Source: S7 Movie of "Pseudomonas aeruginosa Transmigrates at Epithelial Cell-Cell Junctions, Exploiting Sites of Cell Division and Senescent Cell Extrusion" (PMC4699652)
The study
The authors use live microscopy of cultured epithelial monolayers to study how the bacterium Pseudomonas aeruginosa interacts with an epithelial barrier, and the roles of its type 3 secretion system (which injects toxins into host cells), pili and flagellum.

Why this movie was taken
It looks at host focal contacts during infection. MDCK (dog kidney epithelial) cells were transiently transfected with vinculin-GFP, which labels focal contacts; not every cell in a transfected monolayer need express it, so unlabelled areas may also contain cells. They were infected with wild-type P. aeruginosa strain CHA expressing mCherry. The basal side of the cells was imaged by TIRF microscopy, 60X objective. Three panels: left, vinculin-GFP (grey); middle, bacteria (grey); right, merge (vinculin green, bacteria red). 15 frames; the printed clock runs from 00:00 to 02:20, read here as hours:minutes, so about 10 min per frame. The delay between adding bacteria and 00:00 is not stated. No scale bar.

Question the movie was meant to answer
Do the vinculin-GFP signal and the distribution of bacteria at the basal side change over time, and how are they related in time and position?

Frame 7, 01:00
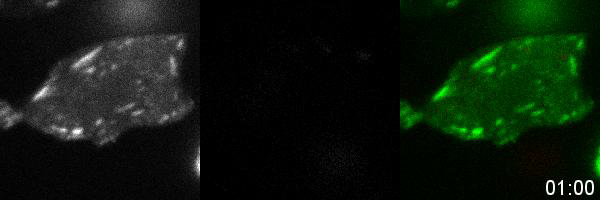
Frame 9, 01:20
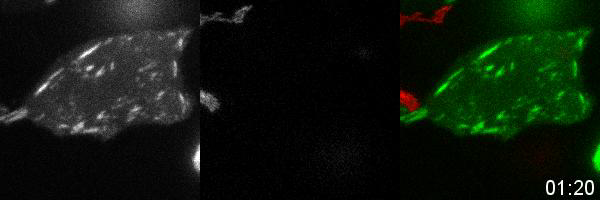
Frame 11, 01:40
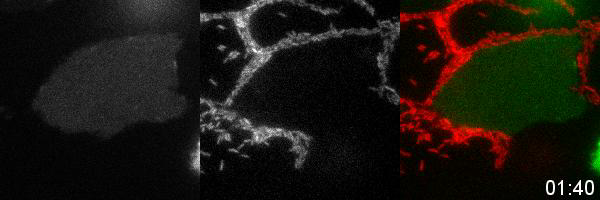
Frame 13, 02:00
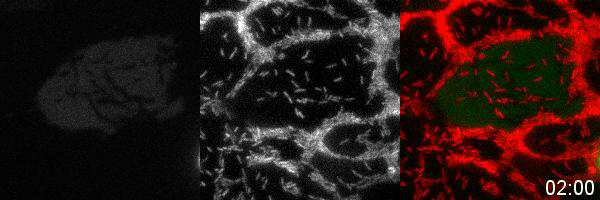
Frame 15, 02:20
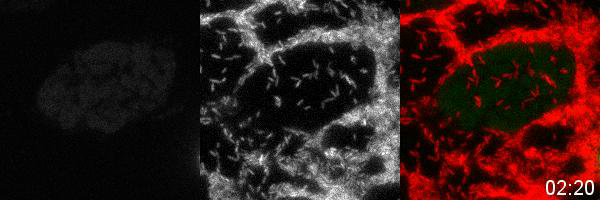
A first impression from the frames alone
Contact loss and bacterial entry beneath the cell run in opposite directions. Seen: focal contacts vanish first at the left end (01:20-01:30) and last on the right (about 01:40). Yet at 01:50 the first rods beneath the cell lie mostly near its right and lower-right margins, with only a couple near the upper-left interior. At 02:00 the left end, contact-free longest and lined by bacteria since 01:30, still has the fewest rods. If contact loss alone opened the underside, entry should begin on the left. Inference: contact loss may be permissive, while entry depends on something else, such as residual non-vinculin adhesion, remaining matrix, membrane lifting, weak right-hand protrusions, or local bacterial motility where the two border fronts converge. The notes record both facts but not the conflict between them.

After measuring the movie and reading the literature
Do bacteria enter where cell grip fails first?
In the one labelled cell filmed, grip points vanished from left to right and most of the first bacteria seen under it were on the right, but there were too few bacteria and only one cell, so this does not show that the two run in opposite directions.

The test that would settle this, entry order against contact-loss order in many cells at fast frame rate, cannot be run: the paper has one vinculin movie, with one fully visible labelled cell at 10 min steps. The nearest repeat, the actin movie, shows no reversal, but on stricter edge margins it shows no clear direction at all.

In that one cell, the contact half of the observation is solid. Vinculin patches cover about 15% of each third at 01:20; by 01:30 they cover 2%, 4% and 12% from left to right, and by 01:40 under 1% everywhere. Bacteria line the border in the same order: 85% of the left perimeter against 21% of the right at 01:30. This fits toxin injection from the cell edge, the authors' proposal, but toxin is not measured here.

The entry half is visible but thin. At 01:50 there are 1, 2 and 6 rods from left to right. The right leads in all 24 settings and stays the densest third to the end. Taken rod by rod the bias is significant (p 0.003-0.011), but the rods form three or four groups, and by group it is not (p 0.14-0.17); nor is right against left by area (p 0.14). Three of nine rods lie in margins the cell has given up by 02:20. By 02:00 the left's low count is mainly its smaller area: 2.3, 2.7 and 3.4 rods per 1000 pixels.

The two orders also need not conflict. Most interior rods appear one frame after contacts are nearly gone everywhere, so entry could wait for a whole-cell state and then begin anywhere. That is inference. One fact cuts against it: at 01:40 a rod tip already reaches inside the right notch, where a trace of contact remains. Bacteria also move at a median of about 2-7 um/min, so after 10 min a rod need not lie near its entry point.

The source paper reports contact loss before entry, invokes membrane lifting and prints these frames in Fig 4B, with arrowheads on both upper-left and lower-right bacteria. A second adhesion-loosening factor, LecB, has been published for bacteria crawling under MDCK cells. What is left as new is a possible delay at one lined, contact-poor edge in 1 of 1 cell. Its cause is untested, and chance or edge shape may be enough.

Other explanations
(1) Edge geometry or retraction makes the right easier (about 22%). For: 3 of 9 F12 rods lie where the cell is gone by 02:20, and a dark track runs at the base of the lower-right lobe later pinched off. Against: 6 of 9 are inside the lasting body. Untested as cause.
(2) A vinculin-independent second gate (matrix, residual adhesion, membrane gap; the first reader's idea), about 10%. For: the left delay; F12 rods lie 0-10 px from the last F10 contacts against an edge-matched median of 9, though this restates the right bias; LecB is published as a separate adhesion-loosening factor. Against: nothing here measures it; group p 0.14-0.17; no reversal in S6.
(3) Bleaching, focus or drift fakes the order (about 3%). Cytosolic GFP falls 48, 42, 38, 32 over F9-F12, but contacts drop from about 15% to under 1% unevenly across the cell.
(4) Rods crossed on the left between frames and moved: not excluded.

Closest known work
PMC4699652 (opened): same cell; contact loss precedes entry. Left as new: only the order across the cell, which is not significant by group. PMC7064779 (opened, passages): P. aeruginosa crawls under sparse MDCK cells, fewer without LecB, and is proposed to loosen integrin-mediated adhesion locally; so a second adhesion factor besides T3SS is already published. It differs: strain PAO1, fixed cells counted per cell, no timing against vinculin and no sector map in the passages read. PMC10062669 (opened, passages): review of paracellular crossing and radial basal spread with ExoS/ExoT, pili and flagella. Five searches found no sector-level map.

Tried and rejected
My earlier claim that S6 shows the matching (left-first) order is withdrawn. Fibre area at 01:20 is 6.4/11.8/13.6% L/M/R, and rods at 01:25 are 6/4/0, p(left)=0.039; but with wider edge margins they become 3/4/0 and 3/3/0, p=0.29 and 0.11, and later frames are 0.10 to 0.49. At 01:25 the middle holds more fibre (3.0%) than left or right (0.7% each) yet has rods. The outline is hand-drawn, and a dark line may be a cell boundary. Also rejected: contact counts after F12 (texture between imprints); raw rod counts at 02:00 (area effect); rod-level p as final (rods are grouped). S5 and S8 not usable.

